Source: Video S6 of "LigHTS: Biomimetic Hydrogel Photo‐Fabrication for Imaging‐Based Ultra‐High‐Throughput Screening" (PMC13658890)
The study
The authors use light to form thin, soft gelatin-methacrylate (GelMA) hydrogels, flat or with microgrooves, directly in multiwell plates, and test human cells cultured on them.

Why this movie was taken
It is a proof of concept with a mechanosensitive, stem-cell-derived cell type. Cardiomyocytes differentiated from human induced pluripotent stem cells (WTC11 line) were seeded at high density on a fibronectin-coated grooved gel (40 µm groove pitch, made from 150 mg/mL GelMA) and filmed 5 days later. No drug treatment is mentioned. Live-cell fluorescent probes report actin (gray) and intracellular calcium (green); the probes are not named in the text available. Single panel, 20x objective, 10 frames per second for about 10 s; the printed clock runs from 0.0 to 9.9 s. A scale bar is drawn, but its length is not given in the text available. The groove direction is not marked in the frames.

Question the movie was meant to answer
How are the cells organised on the grooved gel, and what, if anything, changes in their shape, position or calcium signal over these seconds?

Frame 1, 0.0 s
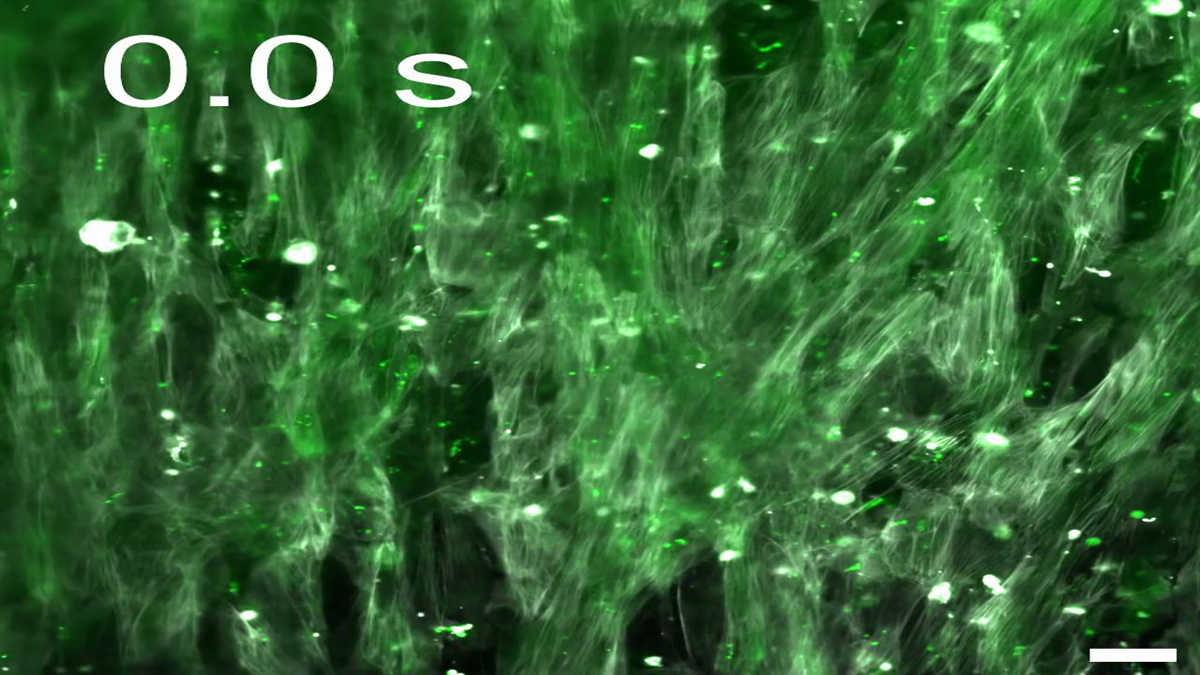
These human iPSC-derived cardiomyocytes have formed a dense, nearly continuous sheet on the grooved gel, and their actin bundles run mostly along one shared axis. That order probably comes from contact guidance, in which adhesions and the actin attached to them extend along the ridges. The groove direction isn't marked, so the match is inferred. Alignment is incomplete: elsewhere in the sheet the bundles turn oblique and fan out, perhaps where cells bridge the grooves and follow their neighbours' tension instead. Dark gaps mark places with few or no cells in focus. The compact, very bright bodies are probably rounded, dying or loosely attached cells and debris.

In cardiomyocytes generally, an action potential opens L-type calcium channels, and the entering calcium releases more from the sarcoplasmic reticulum through ryanodine receptors. Calcium binds troponin, myosin pulls on actin, and SERCA and the sodium-calcium exchanger then clear the calcium so the cell relaxes. Gap junctions can spread each beat through a connected sheet, and immature iPSC-derived cells often pace themselves.

The calcium probe gives a diffuse signal through much of the sheet, but one frame can't separate rest from a transient, since uneven dye loading and cell thickness also set brightness. The coming seconds test whether calcium rises together across cells and whether the actin network shortens with it.

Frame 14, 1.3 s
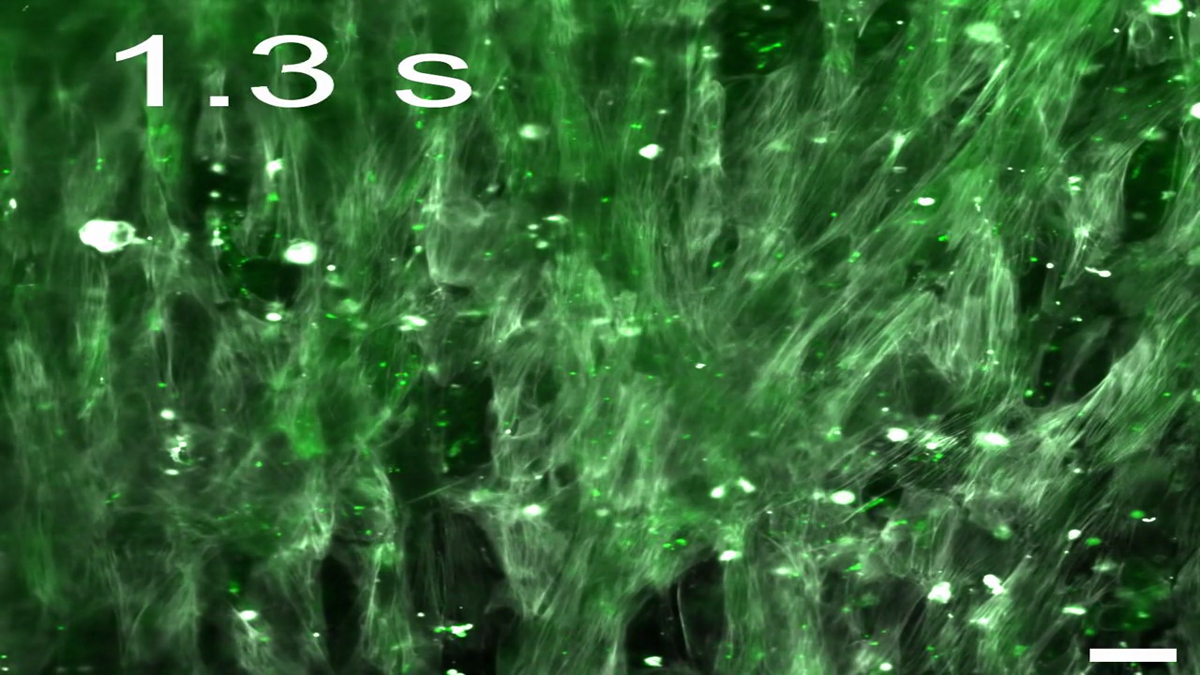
The cardiomyocytes are probably in the falling phase of a calcium transient that began before filming. The diffuse calcium signal declines gradually by about 6% across the sheet, a little more in the fan-shaped centre than in the aligned cells, while the compact bright bodies stay about as bright. If this is a decay, SERCA is returning calcium to the sarcoplasmic reticulum and the sodium-calcium exchanger is exporting the rest. A shared decline would suit cells coupled by gap junctions. Bleaching could also dim the probe, and the gaps lose a little haze too, so a renewed rise is needed to confirm a beat.

The actin network is mechanically at rest: its bundles, the gap edges and the bright bodies hold their places throughout. Any contraction belonging to that earlier transient has therefore already relaxed, which would fit relaxation finishing before the last of the calcium signal fades. How calcium and shortening are coupled in this sheet can't yet be judged.

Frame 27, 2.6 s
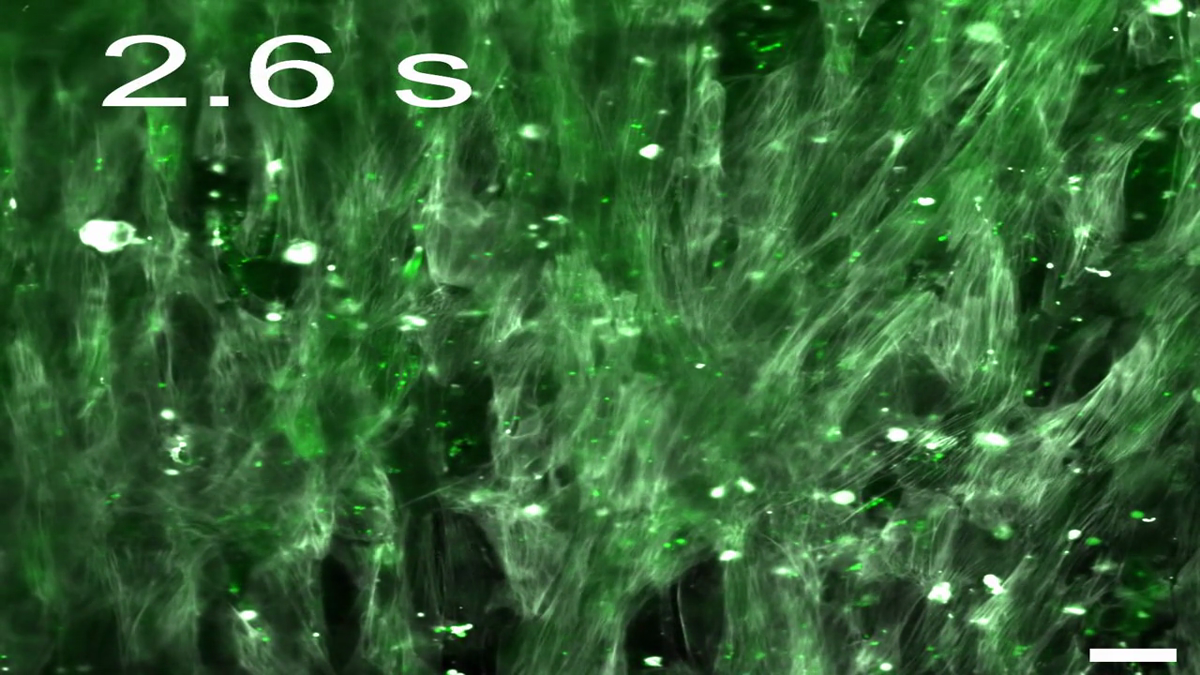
One small cell, or one part of a cell, raises its calcium while the surrounding sheet continues to dim slightly. Beside the folded, actin-rich cell to the right of the dark hole, the calcium probe begins to brighten at about 2.2 s. By 2.6 s it fills a short, bright streak roughly along the local actin axis. Bleaching or defocus would not produce such a confined rise.

The signal builds over about 0.4 s and does not visibly enter neighbours. In cardiomyocytes, an action potential usually raises calcium throughout the cell within tens of milliseconds, so this is more probably local store release, through ryanodine receptors in a myocyte or IP3 receptors in a non-myocyte. Weak gap-junction coupling could help confine it.

The sheet's slower dimming still fits calcium removal or bleaching, with no renewed shared rise to identify a beat. Actin bundles and gap edges stay in place, so this local signal drives no visible shortening.

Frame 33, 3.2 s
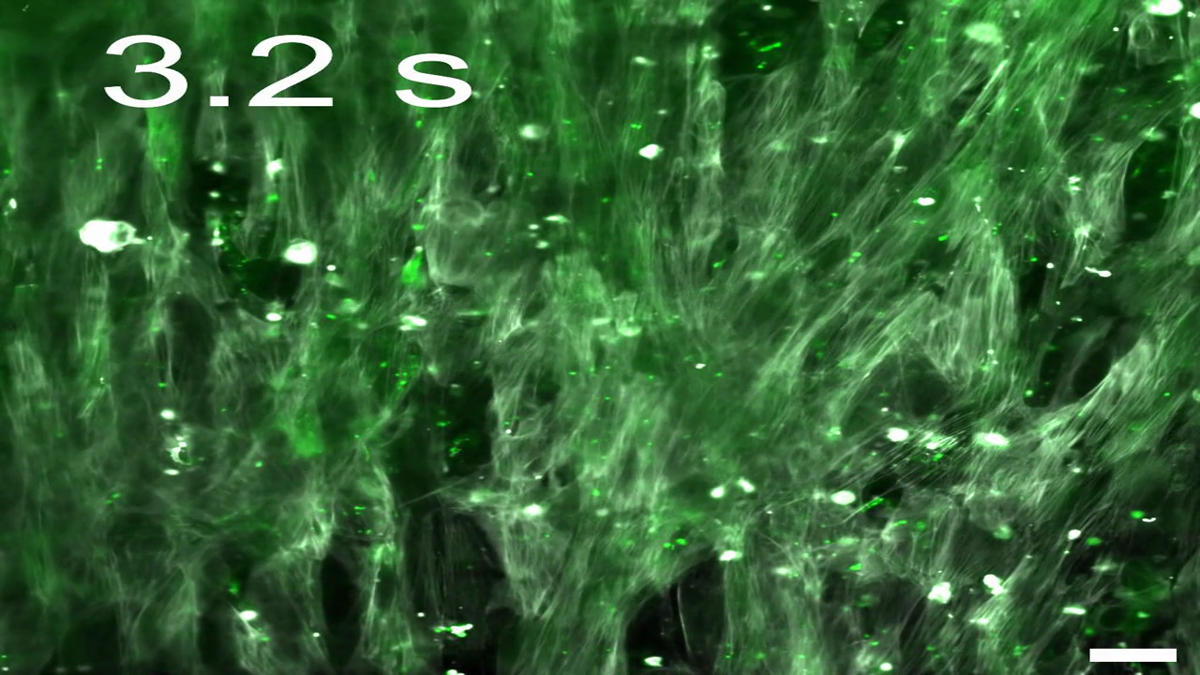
The small cell beside the folded, actin-rich cell keeps its calcium high and fills further. Its signal widens from a narrow streak into a wedge, mostly toward the end away from the small bright spot at its tip, until about 3.0 s, then holds nearly steady to 3.2 s. The sharp outline suggests that calcium has spread through one small cell or process and stops at its membrane, with no visible rise in the neighbours.

The signal has now lasted about 1 s. A calcium spark usually fades within tens of milliseconds, so a single spark is unlikely. Sustained release, probably through IP3 receptors in a non-myocyte, or calcium leaking into a stressed cell, fits better. A slow, uncoupled myocyte remains possible.

The surrounding sheet is flat or very slightly dimmer and shows no shared calcium rise. Its actin bundles and gap edges stay in place, so no beat or contraction is visible, and the local signal still does not pull on its neighbours.

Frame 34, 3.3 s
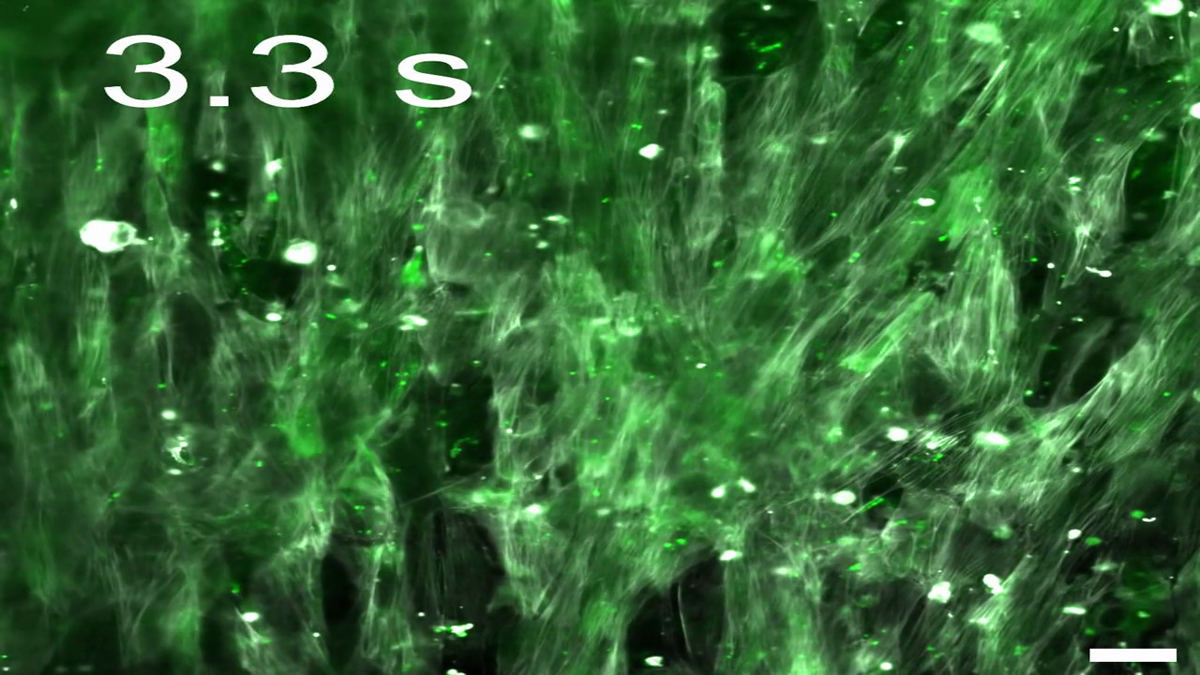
The coupled cardiomyocytes fire together and start to contract: within one 0.1 s frame, calcium rises in many cells and the actin network moves. Gaps and compact bright bodies barely change brightness, so this isn't a flicker in illumination. An action potential probably opened L-type channels and triggered ryanodine-receptor release in each excited cell. In the oblique region, one elongated cell lights up along its length with sharp borders, as expected of whole-cell release.

The rise is patchy. Dimmer cells may be non-myocytes, poorly loaded or slower to respond. In other iPSC-cardiomyocyte sheets, excitation travels at about 10 cm per second [PMC7844414], so it could cross this field between frames, hiding its origin and direction.

This renewed rise strengthens the reading of the earlier dimming as a transient's decay. The small wedge-shaped cell was already bright and shows no clear extra step, consistent with separate calcium control.

Actin bundles and bright bodies are pulled in different directions in different places, so myosin is shortening some cells rather than the whole field drifting. Calcium and movement begin within the same frame, too close together to order here.

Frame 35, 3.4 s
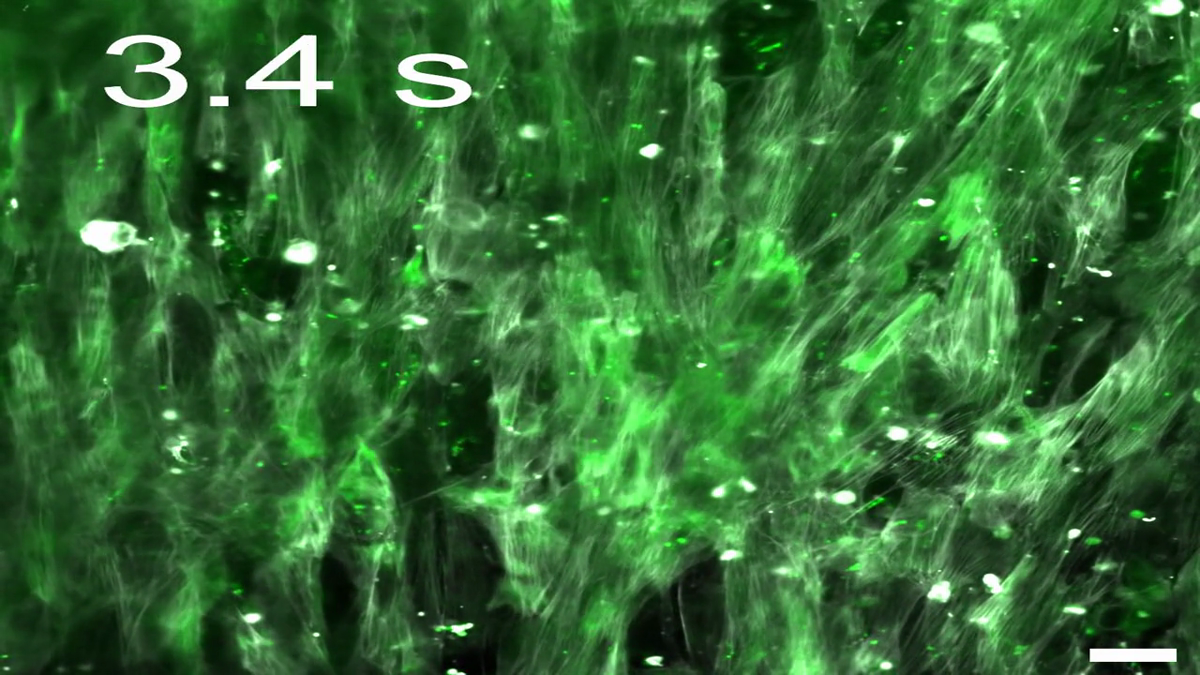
The cardiomyocytes are still in the rising phase of their shared calcium transient, with release and entry outpacing removal, and they are contracting strongly. The elongated oblique cell brightens further along its whole length. Cells that were only modestly raised at 3.3 s, in the fan-shaped centre and toward the upper right, now stand out. The actin-outlined cell left of the large lower gap also brightens.

A rise spanning at least two frames fits iPSC-derived cardiomyocytes, in which calcium rises at the cell edge first and reaches the centre with a delay, probably because T-tubules are lacking [PMC3567046], though probe kinetics may also slow it. Patches gain in place, with no clear travelling front, so the cells differ mainly in amplitude or rise time. The wedge-shaped cell again adds no clear step.

Actin bundles and bright bodies now shift across much of the sheet. Those around the folded, actin-rich cell beside the dark hole are drawn toward its body, and bundles on either side of a patch above the oblique region converge on it. Some cells thus act as contraction centres, pulling their neighbours toward them.

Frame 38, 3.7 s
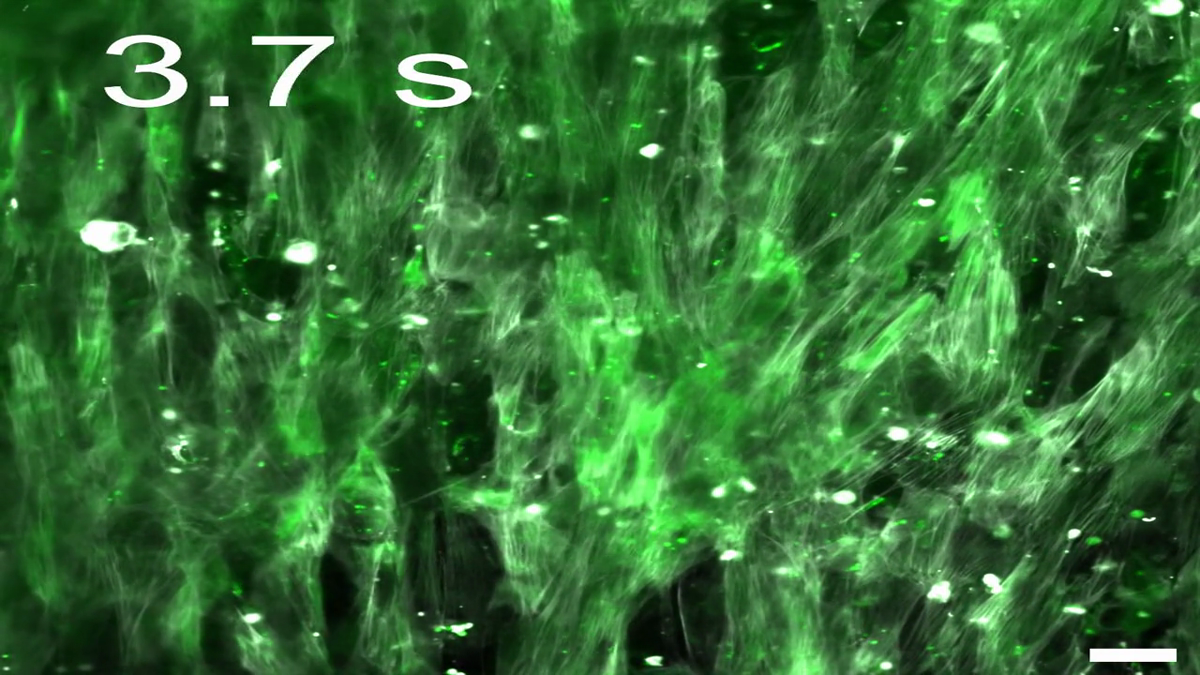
The cardiomyocytes pass the peak of their contraction and fall out of step within their shared calcium transient. The elongated oblique cell, among the first to light up, dims along its body, and the actin-outlined cell left of the lower gap also fades. Meanwhile the aligned cells on the far left brighten gradually, as does the folded, actin-rich cell next to the oblique one, and the fan-shaped centre stays high.

In the early cells, SERCA and the sodium-calcium exchanger probably now outpace release. The slow risers may have sparser release sites, weaker coupling or more dye buffering. Conduction alone would rarely spread peaks by several tenths of a second across so small a field, so differing calcium handling seems likelier.

The actin network is displaced most at about 3.5 s, by up to roughly one-sixteenth of the scale bar, and has begun to return by 3.7 s. Tissue shortens on average along its local actin axis and widens slightly across it, as expected of myofibrils pulling along the bundles. Patches with the strongest calcium rise are mostly compressed, while weakly responding patches tend to be stretched by them. The dark hole keeps nearly the same outline, so movement is uneven.

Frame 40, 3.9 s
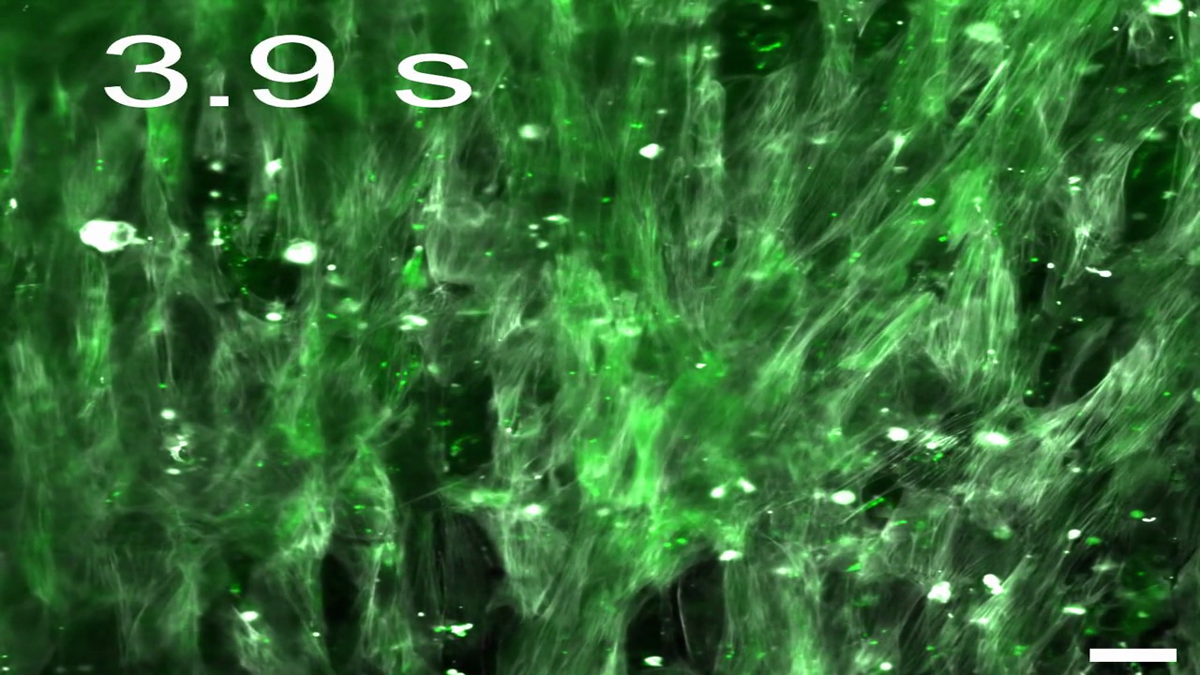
The cardiomyocytes relax quickly, ahead of the fall in their calcium signal. Actin bundles and bright bodies have returned about two-thirds of the way to their resting positions, although the sheet still keeps roughly two-thirds of its calcium rise. In other iPSC-cardiomyocytes, contraction also falls slightly earlier and more steeply than the calcium signal, which has a longer tail [PMC5754453]. Force depends steeply on calcium, so a modest fall may already release many crossbridges, and a dye can lag behind free calcium as it unbinds.

Calcium removal now outpaces release across most of the sheet. The oblique cell and its upper-right neighbours fade the most, and the aligned cells on the far left, still high at 3.7 s, now dim too. The fan-shaped centre keeps about three-quarters of its rise and stays the brightest. SERCA probably does most of the clearing, with help from the sodium-calcium exchanger. The centre may have slower uptake or a longer action potential, or more dye near saturation. Its actin relaxes on about the same schedule as elsewhere, though neighbours may carry it along. Bleaching can't explain such uneven dimming within 0.2 s.

The small wedge-shaped cell stays bright with little change while others recover, further evidence of separate calcium control.

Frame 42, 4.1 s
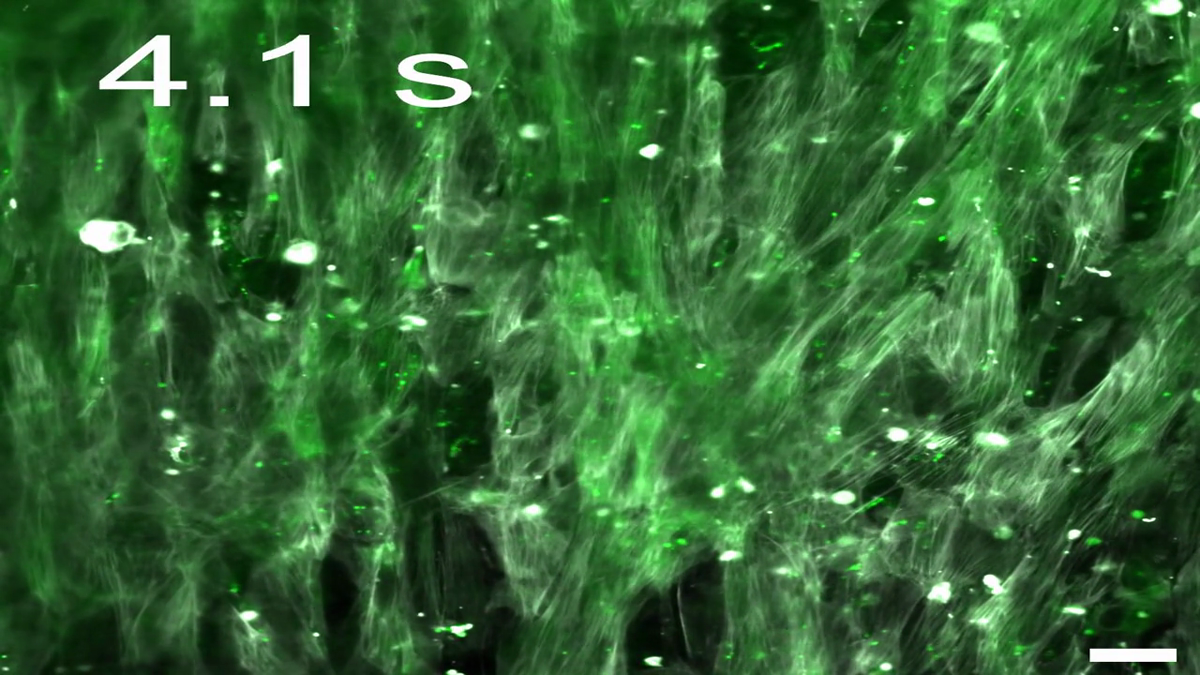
The sheet completes its mechanical relaxation while the fan-shaped centre is still clearing calcium. Actin bundles and bright bodies are back within about a tenth of their peak displacement. The centre's calcium, still about three-quarters of its rise at 3.9 s, fades clearly at 4.0 s and to about two-fifths by 4.1 s, while the oblique cell is almost back to rest and its upper-right neighbours keep declining. Because the centre falls later even in parts that never reach full display brightness, brightness or thickness alone is a weaker explanation for its persistence. Slower SERCA uptake or a longer action potential would delay the fall, although a probe near saturation could also prolong an apparent peak.

The transient has lasted about 0.8 s and is not fully cleared. That is plausible for immature iPSC-derived cardiomyocytes, in which calcium removal is often slow. The far-left aligned cells dim more gently, so recovery remains uneven.

The small wedge-shaped cell stays bright but starts to dim, losing about a fifth of its signal since 3.9 s. Calcium still above its resting level no longer holds the sheet contracted, so it has probably dropped below what the myofilaments need, or the dye reports its fall late.

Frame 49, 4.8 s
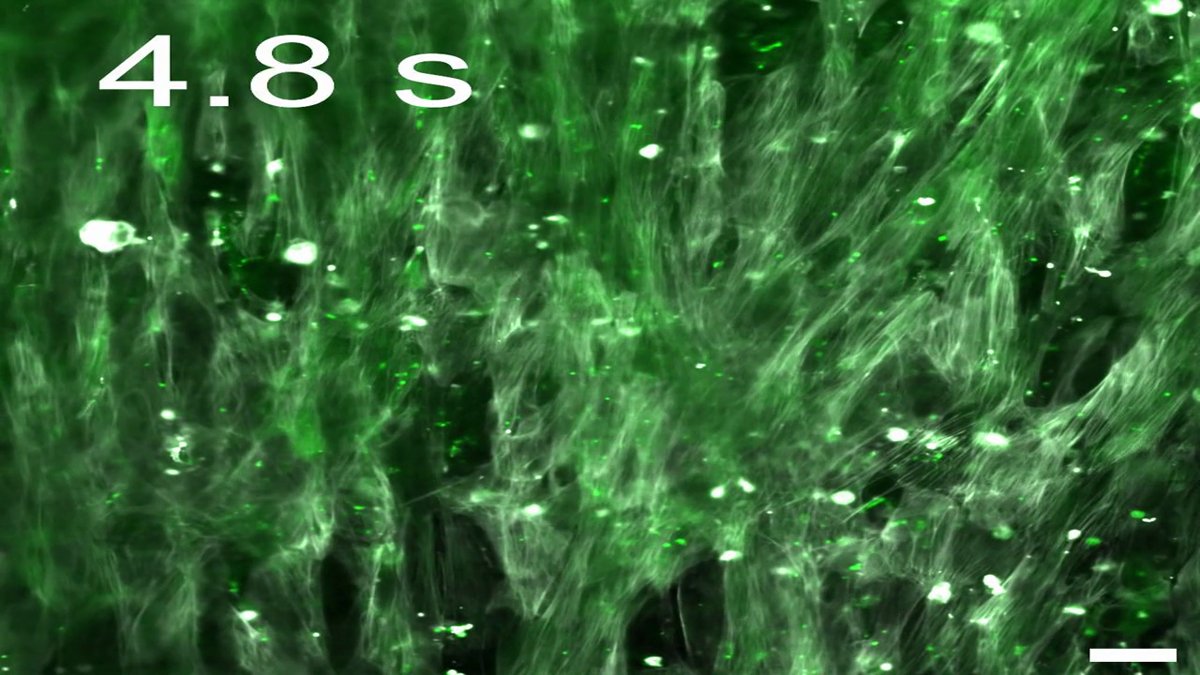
The small wedge-shaped cell is now clearing its calcium. Its signal, highest near 3.5 to 3.6 s, falls to about half by 4.3 to 4.4 s, and about a third is left at 4.8 s, when the wedge is dim but still recognisable. At half height the event lasts nearly 2 s, far longer than the sheet's transient. Its reversal weakens my earlier idea of calcium leaking into a stressed cell. A slow release, perhaps through IP3 receptors in a non-myocyte followed by pumping back into stores, fits better. The cell's identity remains unknown.

The cardiomyocytes meanwhile complete most of their recovery. The fan-shaped centre loses most of its calcium rise by about 4.4 s, then declines more gently, as expected when SERCA and the exchanger slow as calcium falls. This gentle tail resembles the opening dimming, supporting its reading as the end of an earlier beat.

The actin network had already relaxed by about 4.1 s and now stays at its resting positions, including the folded cell's lower edge. This calcium tail therefore runs on without holding the sheet contracted.

